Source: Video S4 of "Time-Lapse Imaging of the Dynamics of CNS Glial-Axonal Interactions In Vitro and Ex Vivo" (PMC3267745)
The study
The authors grow mixed myelinating cultures from embryonic mouse spinal cord, add GFP-labelled neurosphere cells that can become oligodendrocytes or astrocytes, and film how these cells interact with neurites. They also image such cells transplanted into mouse spinal cord.

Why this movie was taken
It is one of the in vitro movies made to follow glial membrane rather than cytoplasm. The culture comes from shiverer mice (Mbp mutant, which do not make compact CNS myelin). The added neurosphere cells carry farnesylated GFP, which labels cell membranes and is the only marker described for this movie; the neurite is unlabelled and is called presumptive. Single greyscale fluorescence panel, Nikon TE2000 widefield time-lapse, day 24 in vitro. The caption gives 3 min intervals over 30 h, but the file has only 213 frames (about 10.6 h at that interval) and no printed clock, so real time per frame is uncertain. Scale bar 10 µm.

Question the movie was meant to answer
How does GFP-labelled glial membrane lying along a presumptive neurite behave over time, and does its shape, extent or position change?

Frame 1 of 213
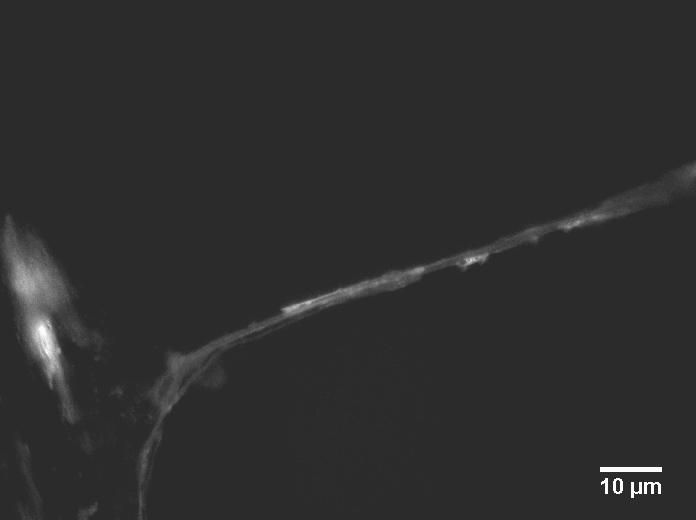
A glial cell has laid its membrane along what is probably an unlabelled neurite, and the movie asks whether that contact is stable or keeps being remodelled. Farnesylated GFP is anchored by its lipid tail to the inner face of the plasma membrane, so brightness reports how much membrane is present, including folds and overlapping layers. In normal CNS, oligodendrocyte processes extend along axons, spread into sheets and spiral around them, and myelin basic protein then zips the cytoplasmic faces together. The shiverer host cells lack that protein, though glia in such tissue still contact and loosely ensheath axons. The genotype of the added cells is not given here, and they could be oligodendrocytes or astrocytes.

At the start, the membrane already forms a continuous tract over roughly 100 µm, but its coverage is uneven. One stretch of about 20 µm is brighter, with sharp parallel strands, and smaller ruffled patches sit further along. At the bend the tract splays into strands with a faint bulge, perhaps a lamella or branch point. A separate, much brighter GFP-positive process lies nearby, partly out of focus. One frame cannot distinguish wrapping from membrane simply lying alongside, nor show which patches are mobile.

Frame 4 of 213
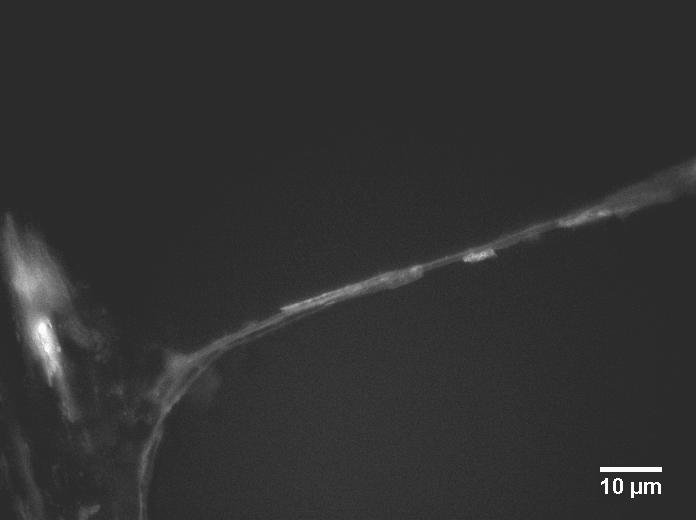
The glial membrane is being remodelled locally while the tract as a whole stays in place. The small ruffled patch changes outline at every time point: its short projections appear and withdraw at different edges. By the end it is compact and sits roughly 1 µm further along the neurite, away from the bend. The patch beyond it also lengthens slightly in that direction. The neighbouring tract barely shifts, so drift or neurite movement is unlikely to explain this. Fast protrusion and withdrawal like this would fit actin-driven ruffling, though actin is not labelled, and a sheet turning around the neurite could look similar.

The long bright stretch, about 23 µm, behaves differently. Both ends hold position while membrane inside it is rearranged, its near end becoming thinner and its signal more even. This suggests anchored ends with a mobile or refolding interior. At the nominal interval this took about 9 minutes, too short to show whether the patch is truly travelling.

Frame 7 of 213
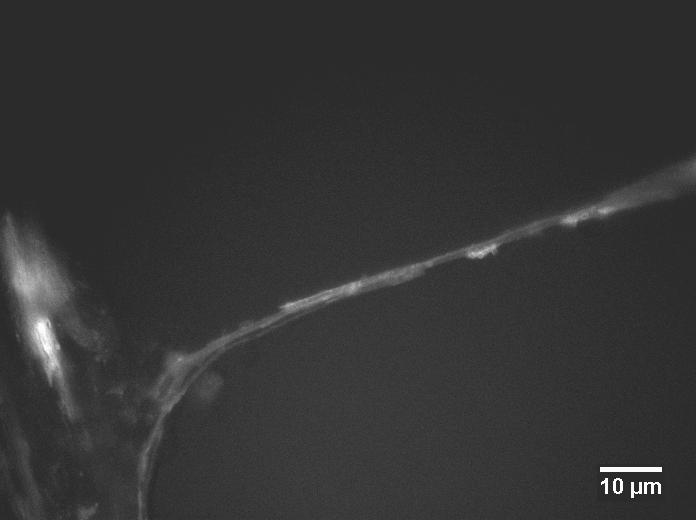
The glial membrane keeps refolding while the tract itself hardly moves. The small patch first flattens against the tract, then roughens, ending with a jagged outer edge and fine projections at the end away from the bend. Both of its ends now lie about half a micron further out, in the same direction as the earlier 1 µm shift, while the facing end of the long stretch holds. The patch therefore seems to creep outward along the neurite as it ruffles, by roughly 1.5 µm over the first 18 min at the nominal interval, though irregular edges could still account for so small a distance.

In the long stretch, membrane gathers about 12 µm from the end nearer the bend: a brighter band builds up there without moving along. The far end meanwhile loses its bright, blunt edge and tapers, so the evening-out of signal noted earlier did not last. The patch beyond the small one goes from one streak to two bright clumps. Local ruffling or folding of the sheet, probably actin-driven, would explain the shape changes; layers sliding around the neurite could too, and widefield images cannot separate them.

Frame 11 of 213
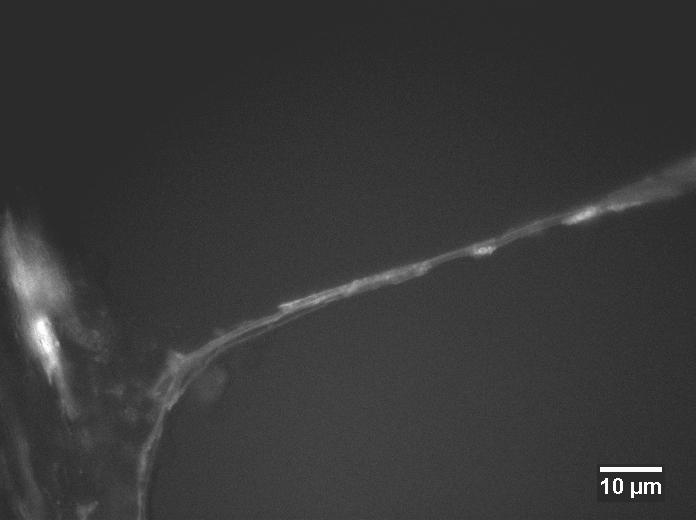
The glial membrane is now gathering into more compact patches, with only slight movement along the neurite. The small patch first draws out to a tapered tip away from the bend, then pulls in to a blunt body about 3.5 µm long, down from about 5 µm. Most of the shortening is at the end nearer the bend, which moves outward by up to 1 µm while the other end nearly holds. Contraction or folding therefore explains more of this change than travel does. Its bright rim and dimmer core suggest membrane folded back on itself, though an enclosed vacuole would look similar.

In the patch beyond, the two clumps prove short-lived: they merge, a fine spike appears and is gone one frame later, and most of the membrane gathers into one spindle with a thin streak beyond it. In the long stretch, the mid-segment band fades and the far end becomes blunt and bright again, so membrane there redistributes reversibly. Actin turnover probably drives this.

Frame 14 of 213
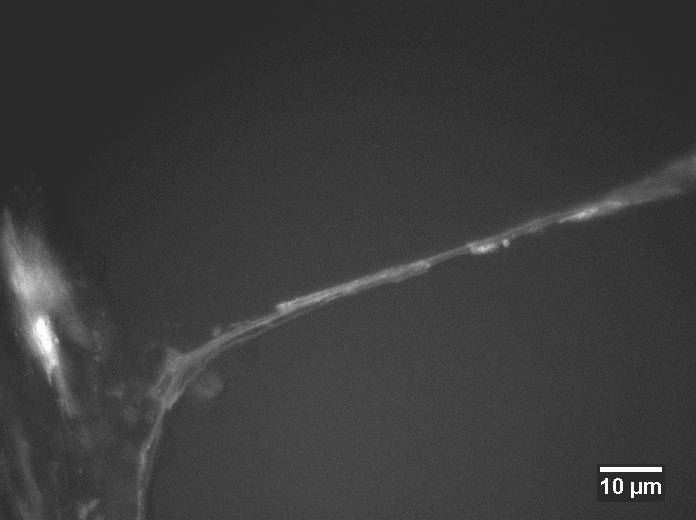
The small patch now reverses its contraction by sending membrane back out along the neurite. It first tightens into a dense clump and its dimmer core largely fills in, which weakens the idea of a stable vacuole and favours a transient fold. A thin projection about 2 µm long then emerges from the end away from the bend. One frame later, a bead about 1 µm across sits just beyond the body with a dark gap between them. The bead is probably the swollen tip of a process whose neck is too thin to resolve here. A shed membrane fragment would look the same, and whether it rejoins the patch should help decide.

The patch beyond does the opposite of its earlier gathering: its spindle thins and joins the streak ahead, forming a slender band roughly 10 µm long. Neighbouring patches thus change shape independently, pointing to local control, probably by actin, rather than one pull along the whole tract. The long stretch keeps its far end nearly in place, but its other end has edged about half a micron toward the bend, so it is now about 25 µm long, slightly more than at the start.

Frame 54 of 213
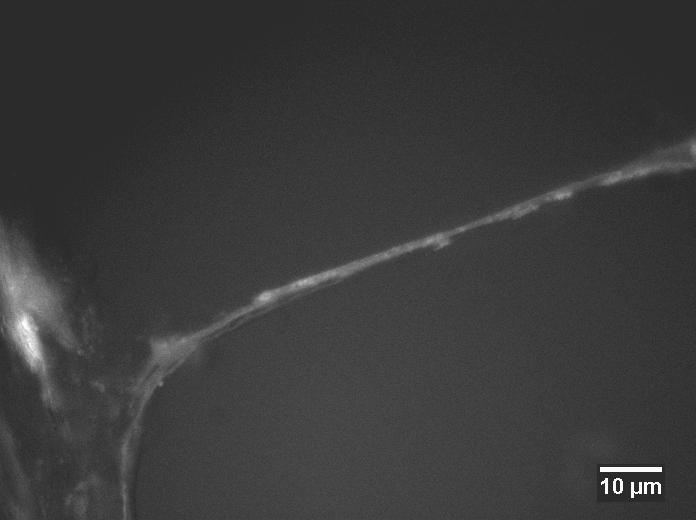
The glial membrane now travels outward along the neurite as well as being remodelled in place, over about 2 h at the nominal interval. The tract and the neighbouring bright process have moved together by about 3 µm, which fits drift of the field. With that allowed for, the long stretch keeps its end nearer the bend, now a compact knob, but its far end lies about 6 µm further along, making it roughly 31 µm long. Its summed farnesylated-GFP signal grows less than its length, so redistributed or unfolded membrane could supply much of this early gain.

The small patch's bead is joined to the body again one frame after it appeared, which favours a process tip over a shed fragment. The patch then draws out into a longer, dimmer sheet. Midway, another bead appears just beyond its tip, with no visible neck; it stays beside the tract, flattens against it and moves outward by about 6 µm by the end. The sheet follows the same way, keeping a thin-membrane gap between itself and the long stretch. Transport within a thin glial process, sliding of the sheet, or a moving neurite could carry them. In related shiverer cultures, rounded membrane protrusions also traverse neurites (PMC4024314).

At the bend, the splayed strands have drawn into a broader, web-like triangle, and the faint bulge beside them has dimmed.

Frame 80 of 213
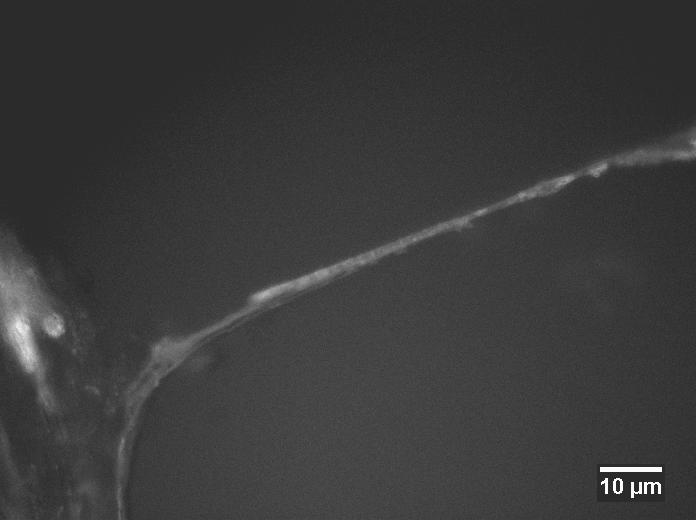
The glial membrane keeps spreading along the neurite, almost entirely away from the bend. Over a nominal 80 minutes the long stretch grows from about 31 to 37 µm. Most of the gain is at its far end, which creeps outward faster in the second half; the compact knob at the other end opens into a blunt band but, after drift, holds its site. This is elongation, not sliding of a fixed-length sheet. The membrane ahead moves as well: the former small patch slides outward by about 4 to 5 µm and the bright body ahead of it by about 7 µm, while a tiny bead crosses part of the gap between the long stretch and the patch in the same direction. An outward flow of glial membrane or a moving neurite could explain this shared direction. The tract beyond the stretch also shifts sideways by about 2 µm while the bend barely moves, so the neurite probably flexes.

The neighbouring GFP-positive process changes more abruptly: its tapered edge rounds into a lobe, then a sphere about 3 µm wide that persists, apparently barely attached. A swollen, retracting tip or a bleb would fit, and photodamage is possible; a focus shift may sharpen it. The faint bulge by the bend comes and goes, so its earlier dimming was not lasting.

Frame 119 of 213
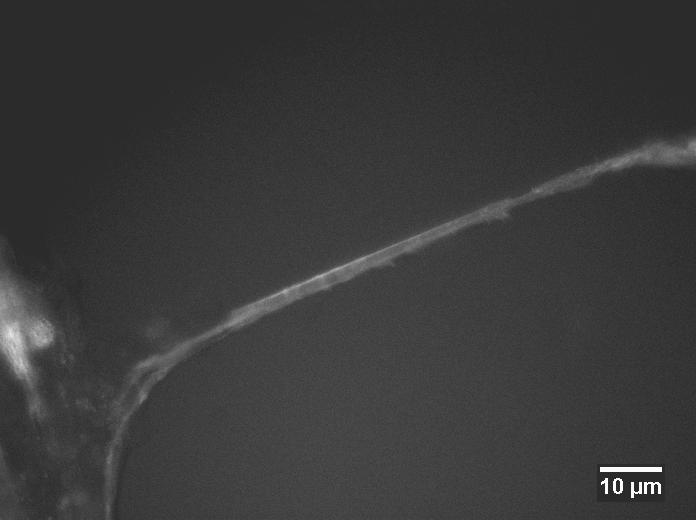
The glial membrane has covered more of the neurite and settled into a longer, more evenly spread band. Allowing for the shared drift of 1 to 2 µm, the long stretch grows from about 37 to 48 µm over a nominal 2 h. Its far end advances steadily throughout, by about 8 µm; the end nearer the bend holds at first, then spreads roughly 2 µm toward the bend in the second half. The bright band there has largely evened out, but the stretch's summed farnesylated-GFP signal rises by about a third, in step with its length. Unfolding alone therefore does not account for the growth; membrane was probably also added, though a focus change could exaggerate the rise. The bright body ahead continues outward, then slows, stops and blends into the outer membrane.

The stretch now has one thin, sharp edge beside a broader, dimmer band with small projections. This suggests a sheet with a mobile margin, but does not prove wrapping. At the bend, the web has opened into two strands with a gap between them. The faint bulge on the inner side of the bend fades, and a second soft bulge appears on the outer side.

The neighbouring sphere persists and now sits closer to its process, making detachment less likely and a short-lived bleb harder to support; a swollen process tip still fits.

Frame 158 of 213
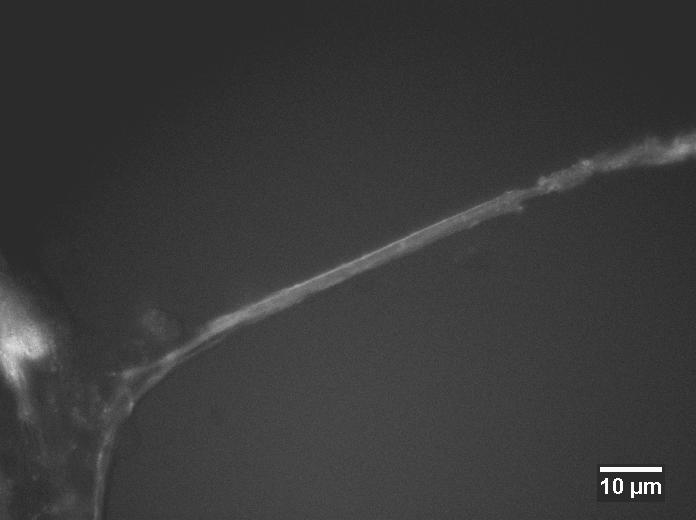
The glial membrane is still gaining ground on the neurite at both ends, but more slowly. Over a nominal 2 h the long stretch grows from about 48 to 54 µm. It reaches roughly 3 µm further outward and about 2 µm closer to the bend after allowing for drift. The thin gap ahead of it narrows from about 4.5 to 3 µm because the membrane beyond has almost stopped moving while the stretch still advances. Its sharp edge persists beside the broader band, so the sheet-like arrangement is durable, though still not proof of wrapping. The membrane beyond has become lumpier, with a bright clump persisting at the edge facing the gap late in the interval; other clumps form and smooth out, so they probably reflect local refolding.

At the bend, one strand now ends in a pointed tip directed toward the neighbouring process. It persists through the later frames, suggesting a stabilised side projection, though neurite tension could also expose it.

The neighbouring sphere has become a broad lobe continuous with its process. Reabsorption of a swollen tip or bleb would fit better than a shed fragment, although overlap or defocus could hide a boundary.

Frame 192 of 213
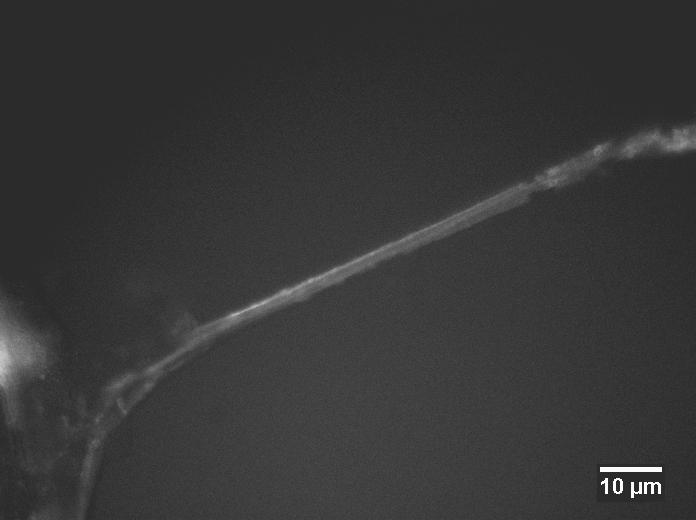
The glial membrane has nearly stopped spreading along the neurite but is still remodelling its margins and the splayed region at the bend. Over a nominal 1.7 h the long stretch changes little in length. Its outer end becomes blunter and sits about 1 µm closer to the lumpy membrane beyond, leaving a gap of only about 2 µm. Its sharp edge and broader band persist, suggesting a stable sheet with a mobile margin. The outer membrane meanwhile divides: early in the interval a thin neck opens about 12 µm beyond the gap and then persists, separating a lumpy segment from the membrane further out. Local contraction or refolding would explain this, though early fragmentation would look similar.

At the bend, the pointed tip lasts into the first part of the interval and is then replaced by a blunt, folded end, so it was a long-lived projection rather than a permanently stabilised one. The two strands now frame an open gap with a fine spur inside it, which persists over the later frames and is probably a small membrane bridge or fold.

The soft bulge on the outer side of the bend, previously separate from the tract, shifts about 4 µm along it and comes to lie against it. It could be a lamella being drawn in or another process making contact, though overlap in depth would look similar. The neighbouring lobe has defocused, so its reabsorption cannot be judged further.

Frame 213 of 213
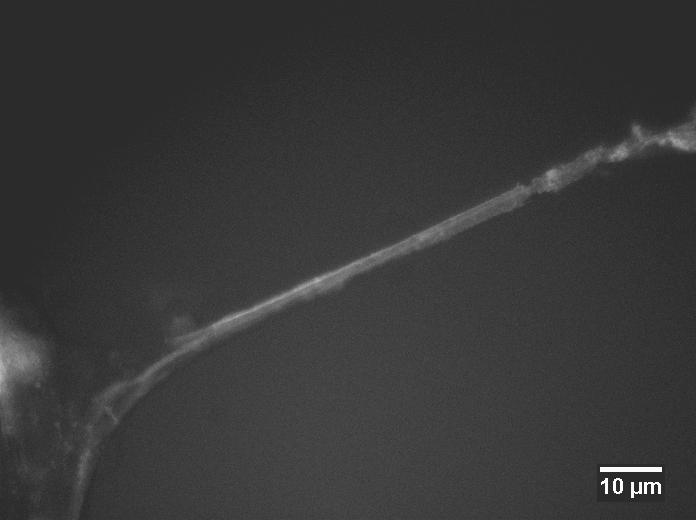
The glial membrane holds its overall coverage of the neurite while reorganising at both ends, so this final nominal hour is remodelling rather than spreading. The long stretch keeps its outer end, sharp edge and broader band, and the narrow gap to the membrane beyond stays at about 2 µm. The outer membrane, already divided by one neck, separates further: a second bright clump stands out beyond that neck, and the membrane beyond it thins to a narrow strand. A short side projection rises from this thinned region in the last several frames, which would fit local folding and protrusion, although early fragmentation or beading cannot be excluded.

At the bend, the blunt upper strand now curves back to the tract and closes the gap into a loop. The spur lengthens to cross much of it early in the interval and then persists, supporting a membrane bridge or fold. The bulge stays beside the tract with a tapered foot alongside it, making real contact more likely, though depth overlap remains possible.

Across the movie, glial contact persists while membrane extent, shape and position along the neurite change substantially, and wrapping remains unproven.

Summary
Glia extend membrane along neurites as mobile sheets, and farnesylated GFP shows where that membrane lies and folds. Here the contact with the presumptive neurite lasted throughout while the membrane on it was remodelled at two speeds. Times assume 3 min per frame; if the file spans 30 h, they are nearly threefold longer. In the first 40 min (frames 1–14), small patches ruffled, contracted and sent out projections within minutes, while the long stretch grew only from 23 to about 25 µm. By 2.7 h (frame 54) it measured about 31 µm, by 5.9 h (frame 119) about 48 µm, and by 7.9 h (frame 158) about 54 µm. Over the same hours the small patch and a bright bead beyond it travelled outward ahead of the stretch. The stretch evened out into a band with one sharp edge and a ruffling margin. Spreading then nearly stopped, but by 10.6 h the splayed membrane at the bend had closed into a loop and the outer membrane had divided into clumps. Local actin turnover probably drives the fast changes, though actin was not labelled.

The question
The movie answers this largely. Shape, extent and position all change while contact persists: patches alter between frames 1 and 14, the long stretch more than doubles in length by frame 158 and then plateaus. It gains mostly away from the bend, and later also toward it, so it elongates rather than sliding as a fixed length. Separate pieces of membrane do move: a bead formed near frame 28 advances about 15 µm by frame 90, roughly 5 µm per hour at the nominal interval, and then stalls. This outward movement opposes the field drift, although the tract itself flexes and the unlabelled neurite could be moving too. Wrapping is not shown, because widefield images cannot separate a spiral from a sheet lying alongside. Real time is uncertain, so rates are too.

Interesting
The source of the added membrane changes with time. Up to about frame 40 the stretch lengthens while its summed signal stays nearly flat, as if folds were being drawn out. From then to frame 150 the summed signal roughly doubles as length grows from about 30 to 54 µm, so folds alone cannot supply it. I am confident of the elongation, less of the source, because focus affects brightness. Confocal stacks measuring total membrane, photobleaching recovery and an exocytosis reporter would test this.

A gap of thinly covered tract separates the stretch from the membrane beyond in every part of the movie. It is carried outward by about 13 µm and narrows from about 7 to 2 µm without closing. Two neighbouring sheets might restrain or push each other, or one sheet might have a thin neck. Confidence in the movement is high, in the cause low. Labelling individual cells differently, ablating one side, labelling the neurite, and staining for Caspr and ankyrin G would distinguish these.

The outer membrane becomes lumpy and divides into clumps with thin necks (from about frame 164, again after frame 203), while the long stretch stays smooth. This could be local refolding, crowding by the advancing stretch, early fragmentation, light damage or a response to tension. I am fairly sure of the clumping, not its cause. Lower light doses, a viability dye, and a labelled neurite cut to release tension would help.

